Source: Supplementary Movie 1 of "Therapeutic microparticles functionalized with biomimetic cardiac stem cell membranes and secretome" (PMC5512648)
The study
The authors make synthetic particles from the polymer PLGA, load them with medium conditioned by human cardiac stem cells, and cloak them with membrane fragments of those cells. They test how these cell-mimicking microparticles (CMMPs) interact with heart muscle cells in culture and what they do in a mouse model of myocardial infarction.

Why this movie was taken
It is the control of a pair of movies of particles co-cultured with neonatal rat cardiomyocytes, which can beat in culture. The particles here are Control MP1: PLGA loaded with the conditioned medium but without the membrane coat, made to a size similar to that of the stem cells. The companion movie shows the coated CMMPs. Single greyscale transmitted-light view, with no fluorescent marker visible; 59 frames. No clock, scale bar or labels are printed in the frames; the frame interval and scale are not stated for the movie, and nothing in the frames marks which round objects are particles.

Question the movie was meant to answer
When cardiomyocytes beat, do the uncoated particles next to them move, and how does any such movement relate in time to the beating?

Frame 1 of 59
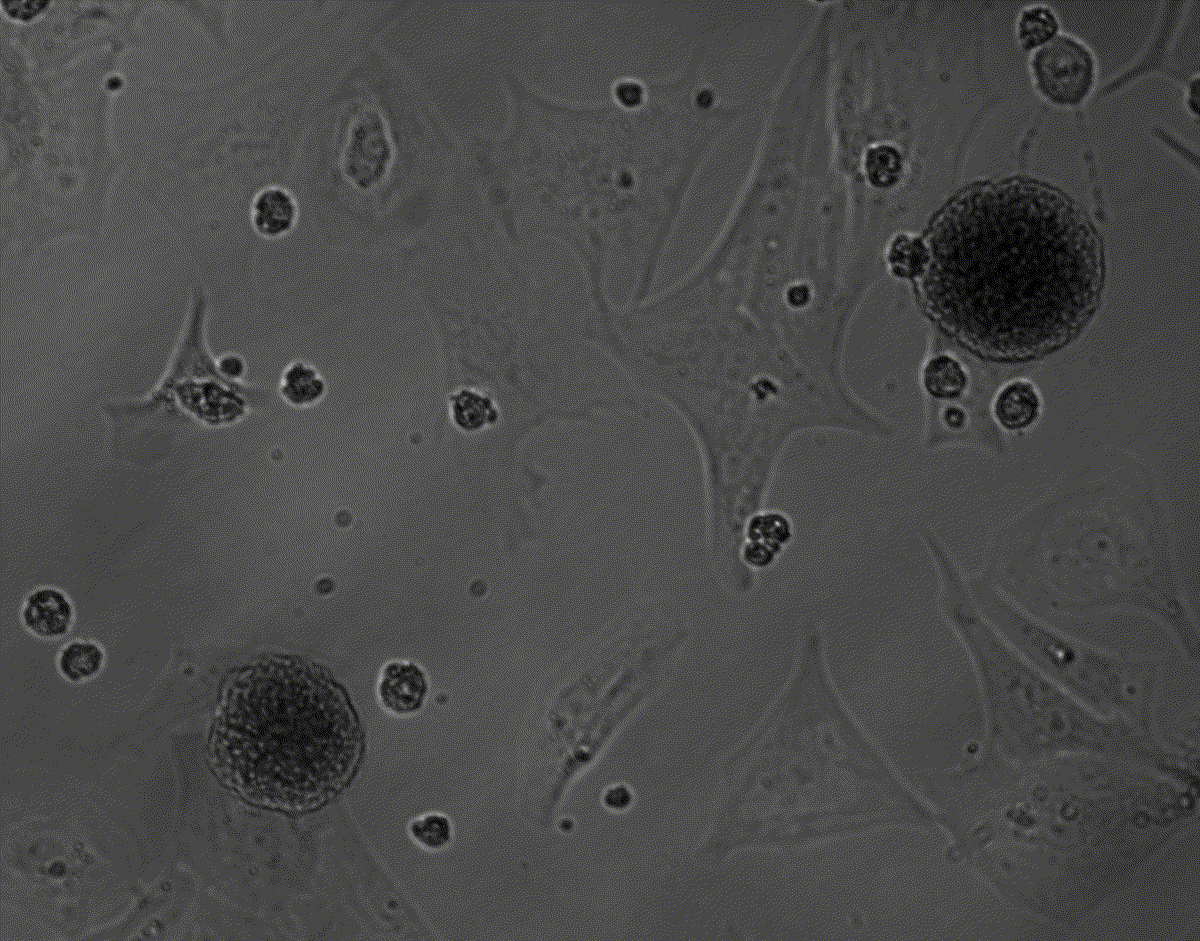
Neonatal rat cardiomyocytes, probably alongside some fibroblasts, share this dish with synthetic PLGA particles. The cells are attached and spread into thin, angular sheets with tapering processes, some overlapping or touching, so they have enough adhesion to pull on the substrate and on one another.

In cultured cardiomyocytes generally, spontaneous depolarization opens calcium channels, calcium released from the sarcoplasmic reticulum lets myosin pull on actin in the sarcomeres, and the cell shortens, then relaxes as calcium is pumped away. Gap junctions can spread the beat between touching cells. Sarcomeres are not resolved here, so only motion will tell which cells are contractile.

The two large, opaque, finely granular spheres are the likeliest Control MP1 particles, since dense polymer scatters light strongly, though cell aggregates are not excluded. The smaller round, bright-rimmed bodies are probably poorly attached or dying cells, but some could be particles. One abuts the upper large sphere, and thin cell margins lie close to both spheres.

Without the stem-cell membrane coat, a particle has no contractile machinery and lacks the coat's adhesion proteins. Any rhythmic movement should therefore be passive, through contact or fluid, and follow the beat. A single frame cannot show whether any cell is contracted or relaxed; this is the positional reference.

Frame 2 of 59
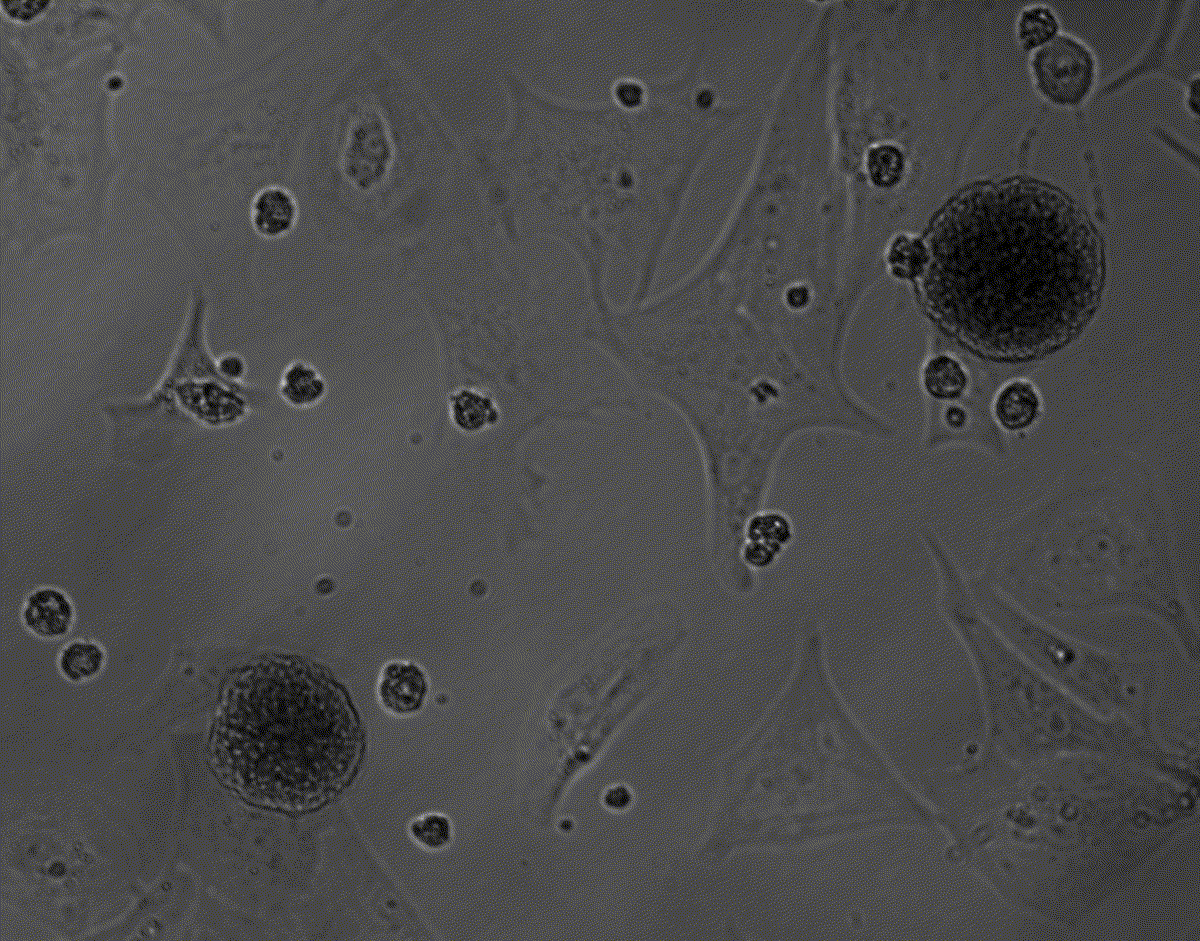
A cell here relaxes over this single step. The dark inclusion in the broad spread cell beside the upper sphere slides toward that cell's narrow end by about a tenth of its own width. The rounded body on the elongated cell moves toward the upper sphere by about a twentieth of its width. Objects on or in different cells move together and in different directions, so this is not a shift of the whole field; triangular and spindle cells elsewhere stay still.

This fits cardiomyocytes leaving a contraction: calcium is pumped back into the sarcoplasmic reticulum, myosin lets go of actin, and the stretched adhesions and cytoskeleton pull the cell back to its resting length. The first frame was then probably caught during a beat.

The upper sphere, the likely Control MP1 particle closest to this motion, does not visibly follow, and neither does the lower one. One step cannot establish a rhythm; that needs the same displacement to return.

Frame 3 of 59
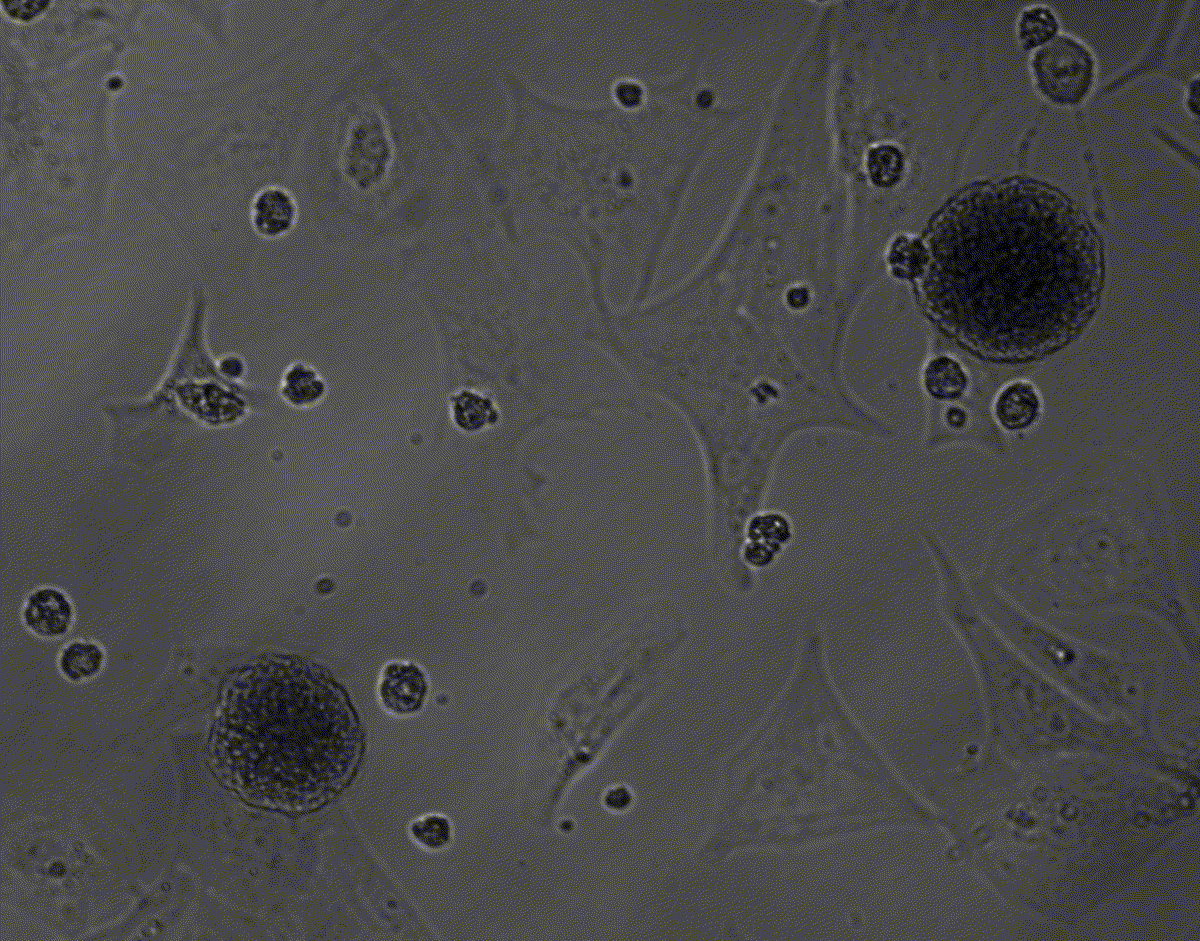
The cells stay relaxed. The inclusion in the broad cell and the rounded body on the elongated cell hold the positions they reached in the previous frame, so the relaxed state outlasts the step that led to it, as diastole does when calcium stays low between action potentials. The small cell emerging from beneath the upper sphere keeps its two pointed corners and the inward-curved edge between them. Edges of this shape usually reflect steady actomyosin tension held between adhesion sites, which fibroblasts and resting cardiomyocytes both maintain, so shape alone does not show which cells can beat.

Both likely Control MP1 spheres also stay where they were, with any differences no larger than flicker. The particles are not drifting, which makes a useful resting baseline: a later displacement that coincides with the broad cell's contraction would stand out as a pull or a fluid push. The uncoated surface has not yet been tested against the start of a beat.

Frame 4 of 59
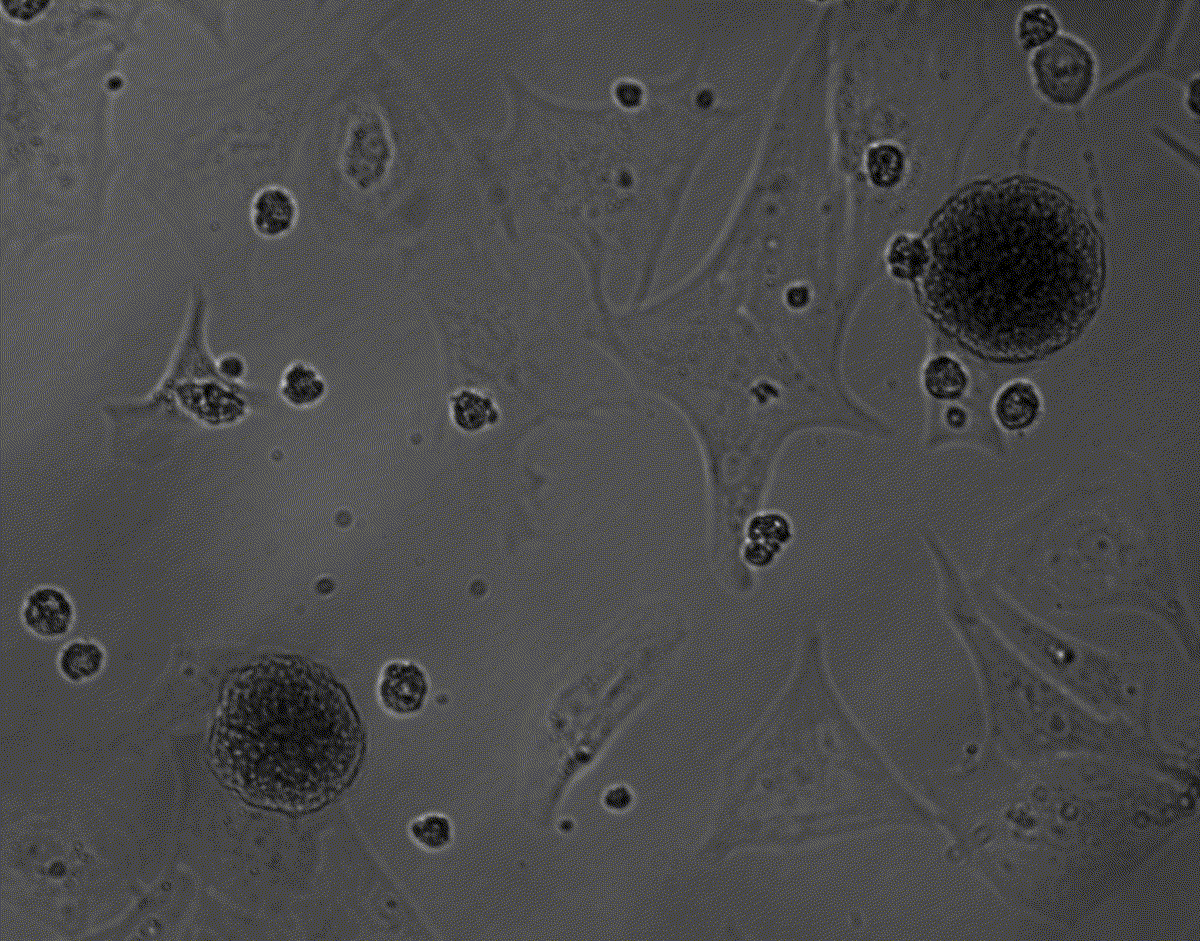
The cells remain at rest for a third frame, with the broad cell's inclusion and the rounded body on the elongated cell unmoved. This is a quiet interval between contractions, during which nothing pulls visibly on the likely particles. The small cell under the upper sphere keeps its two corners, and the round bodies beside it hold their spacing from the sphere. The slight differences at the lower sphere and at the tip of the triangular cell are no larger than flicker, so I would not call them contraction or displacement.

The particles' identity deserves some caution. The large spheres are roughly two to four times as wide as the oval nuclei visible in spread cells, which is large for something made about the size of a stem cell. Similar large granular spheres are nevertheless the obvious particles in the paper's movies of the coated version, so they remain the best candidates. The smaller round bodies look more like rounded cells, and one of them has already moved with a cell.

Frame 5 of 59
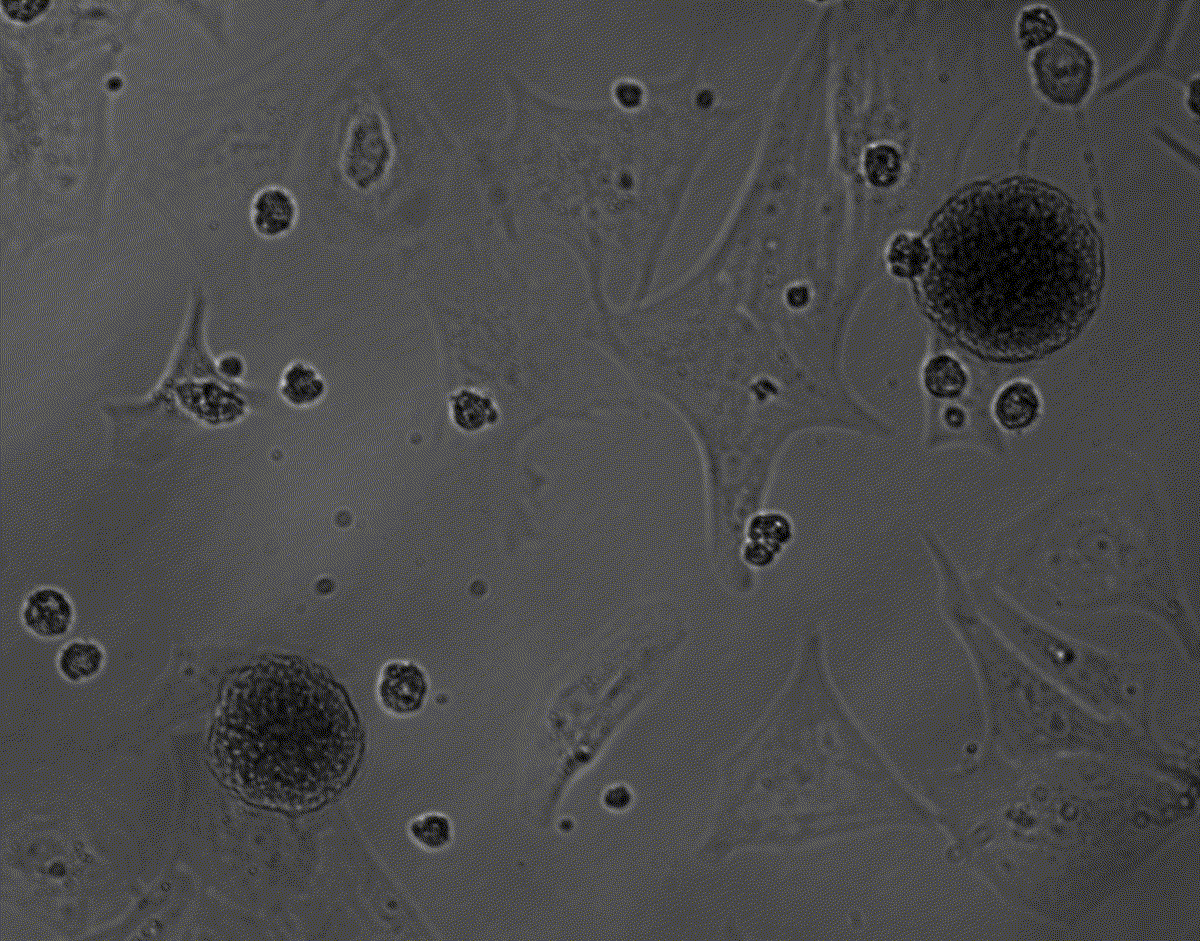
The cells contract in this frame. In the broad spread cell the interior is drawn away from the anchored narrow end, carrying its dark inclusion by about a tenth of the inclusion's width. The rounded body on the elongated cell jumps away from the upper sphere by about a twentieth of its width. The body against the sphere's rim shifts slightly along it, and a small round body on the cell beneath the sphere shifts too. Other spread cells, including two far from the sphere, deform in the same frame.

This is what a spontaneous beat would produce: calcium released from the sarcoplasmic reticulum lets myosin pull on actin, while adhesions hold the cell's tips, so the interior moves more than the outline. The lengthwise lines in the elongated cell could be actin bundles or myofibrils, though no cross-striations are resolved.

The upper sphere shows no displacement beyond flicker although objects touching it or beside it move. The likely uncoated particle is therefore probably not gripped firmly enough to be pulled.

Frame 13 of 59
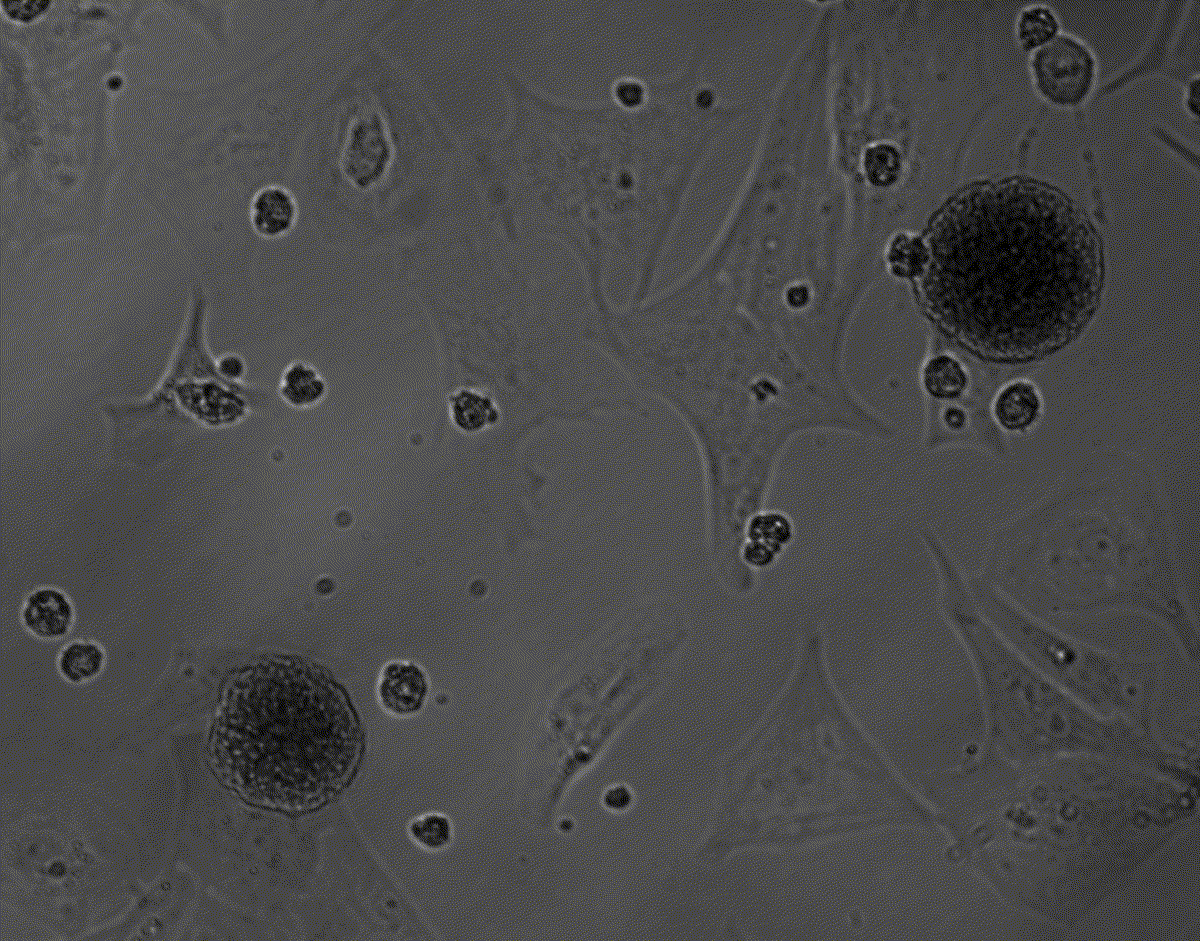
The cardiomyocytes beat twice more, contracting at frames 9 and 13 and resting between, so the last frame catches them contracted. In each beat the rounded body on the elongated cell moves away from the upper sphere by about 6% of its width and then returns. The broad cell's inclusion is drawn away from that cell's narrow end. The longer-lasting position, nearer the sphere, is the relaxed one. With the earlier contraction at frame 5, beats come every four frames, a regular rhythm like that of cells driven by a pacemaker.

Spread cells well away from the sphere deform in the same frames, so several cells fire together within one frame. In other cardiac cultures, gap junctions between touching cells spread the action potential in this way; whether they do so here is not shown.

The body against the upper sphere's rim is tugged along the rim in both beats, but the sphere itself stays put beyond flicker. The pull reaches the sphere's edge without carrying the likely uncoated particle, perhaps because its surface slips or because it is heavy and rests mainly on the dish.

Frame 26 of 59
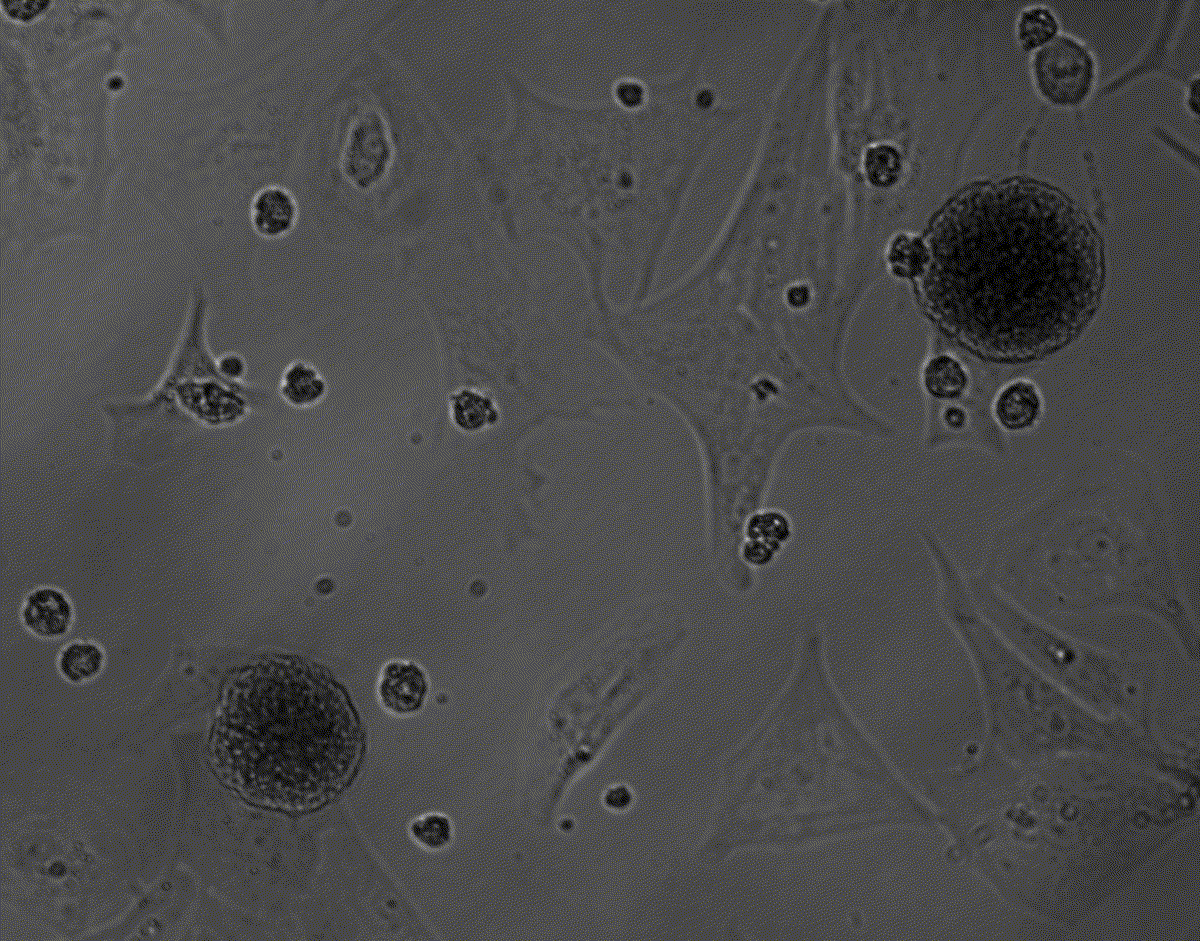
The culture keeps beating, with contractions at frames 18, 21 and 26, so intervals now vary between three and five frames. Each time, the broad cell's interior is drawn from its narrow end, the rounded body on the elongated cell swings away from the upper sphere, and both recover. After the beat at 21 the broad cell is still contracted one frame later, while the rounded body has mostly returned, so relaxation is not equally fast everywhere.

For the last beat, two spread cells far from the sphere already contract at frame 25, one frame before the broad and elongated cells. A wave of excitation passing across the culture would give that order, although the coarse sampling leaves the delay uncertain.

No cell crawls or remodels, and adhesions hold the tips in place through every beat. The upper sphere still shows no displacement tied to the beats, even though a small body on the cell beneath it moves. The likely uncoated particle is in contact with, or very close to, working cells and does not follow them.

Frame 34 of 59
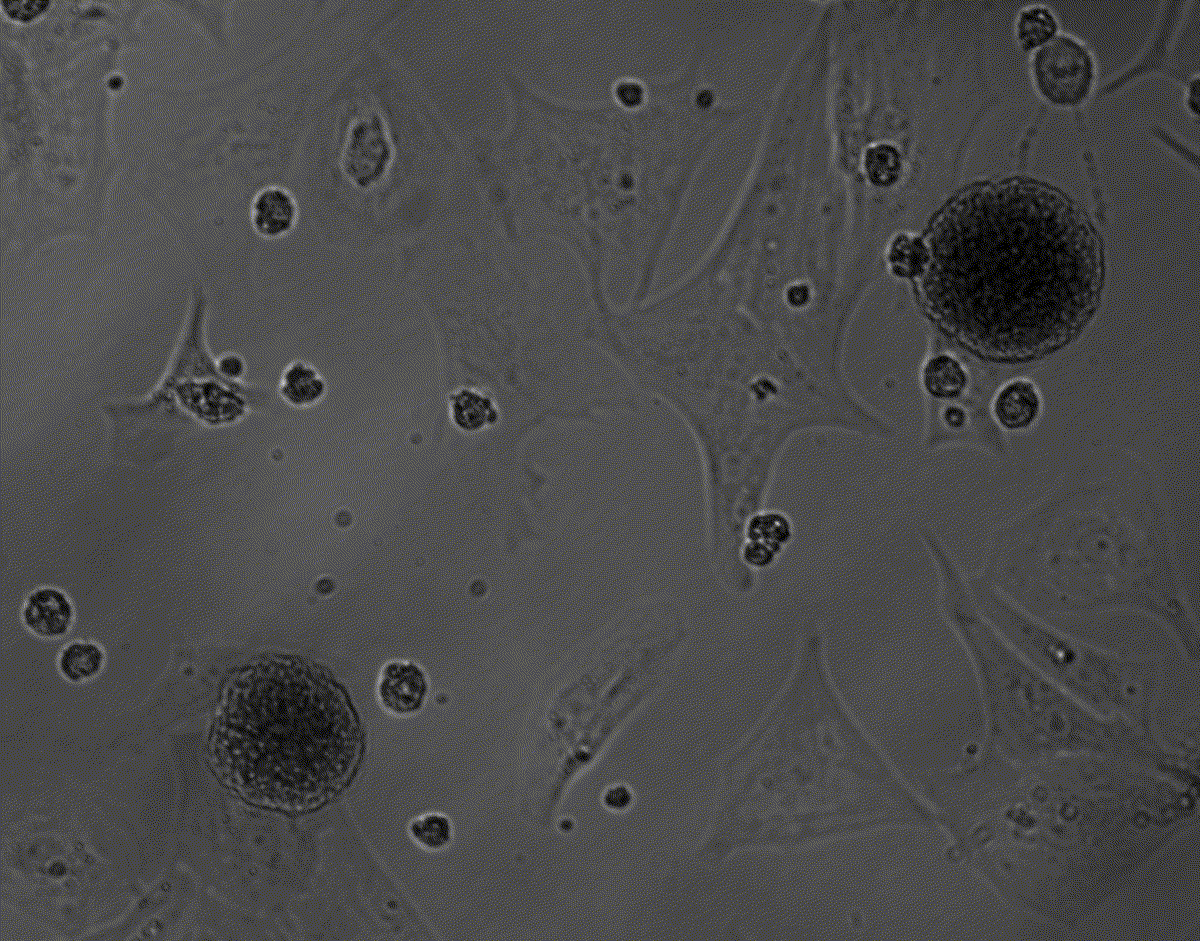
The cells beat twice more, around frame 30 and at frame 34, where this interval ends with them contracted. The dark inclusion in the broad cell is carried away from the narrow end by about a tenth of its width in each beat, while the tip itself stays anchored. The cell's concave sides bow slightly outward as its interior shifts lengthwise, as expected when a cell of fixed volume shortens between fixed adhesions.

As in the previous beat, the spread cells far from the sphere contract first, at frame 29, and the broad cell peaks at 30. At frame 34 all of them contract in the same frame. The delay between cells is therefore close to or below one frame, and sampling decides whether it is seen.

The upper sphere stays in place through both beats, to within flicker, although the body against its rim and the small round body below it shift. The neighbours plainly contract, so the sphere's stillness now points to poor transmission of their pull rather than to absent beating. Whether that reflects the bare polymer surface, the sphere's weight or its support cannot be told here.

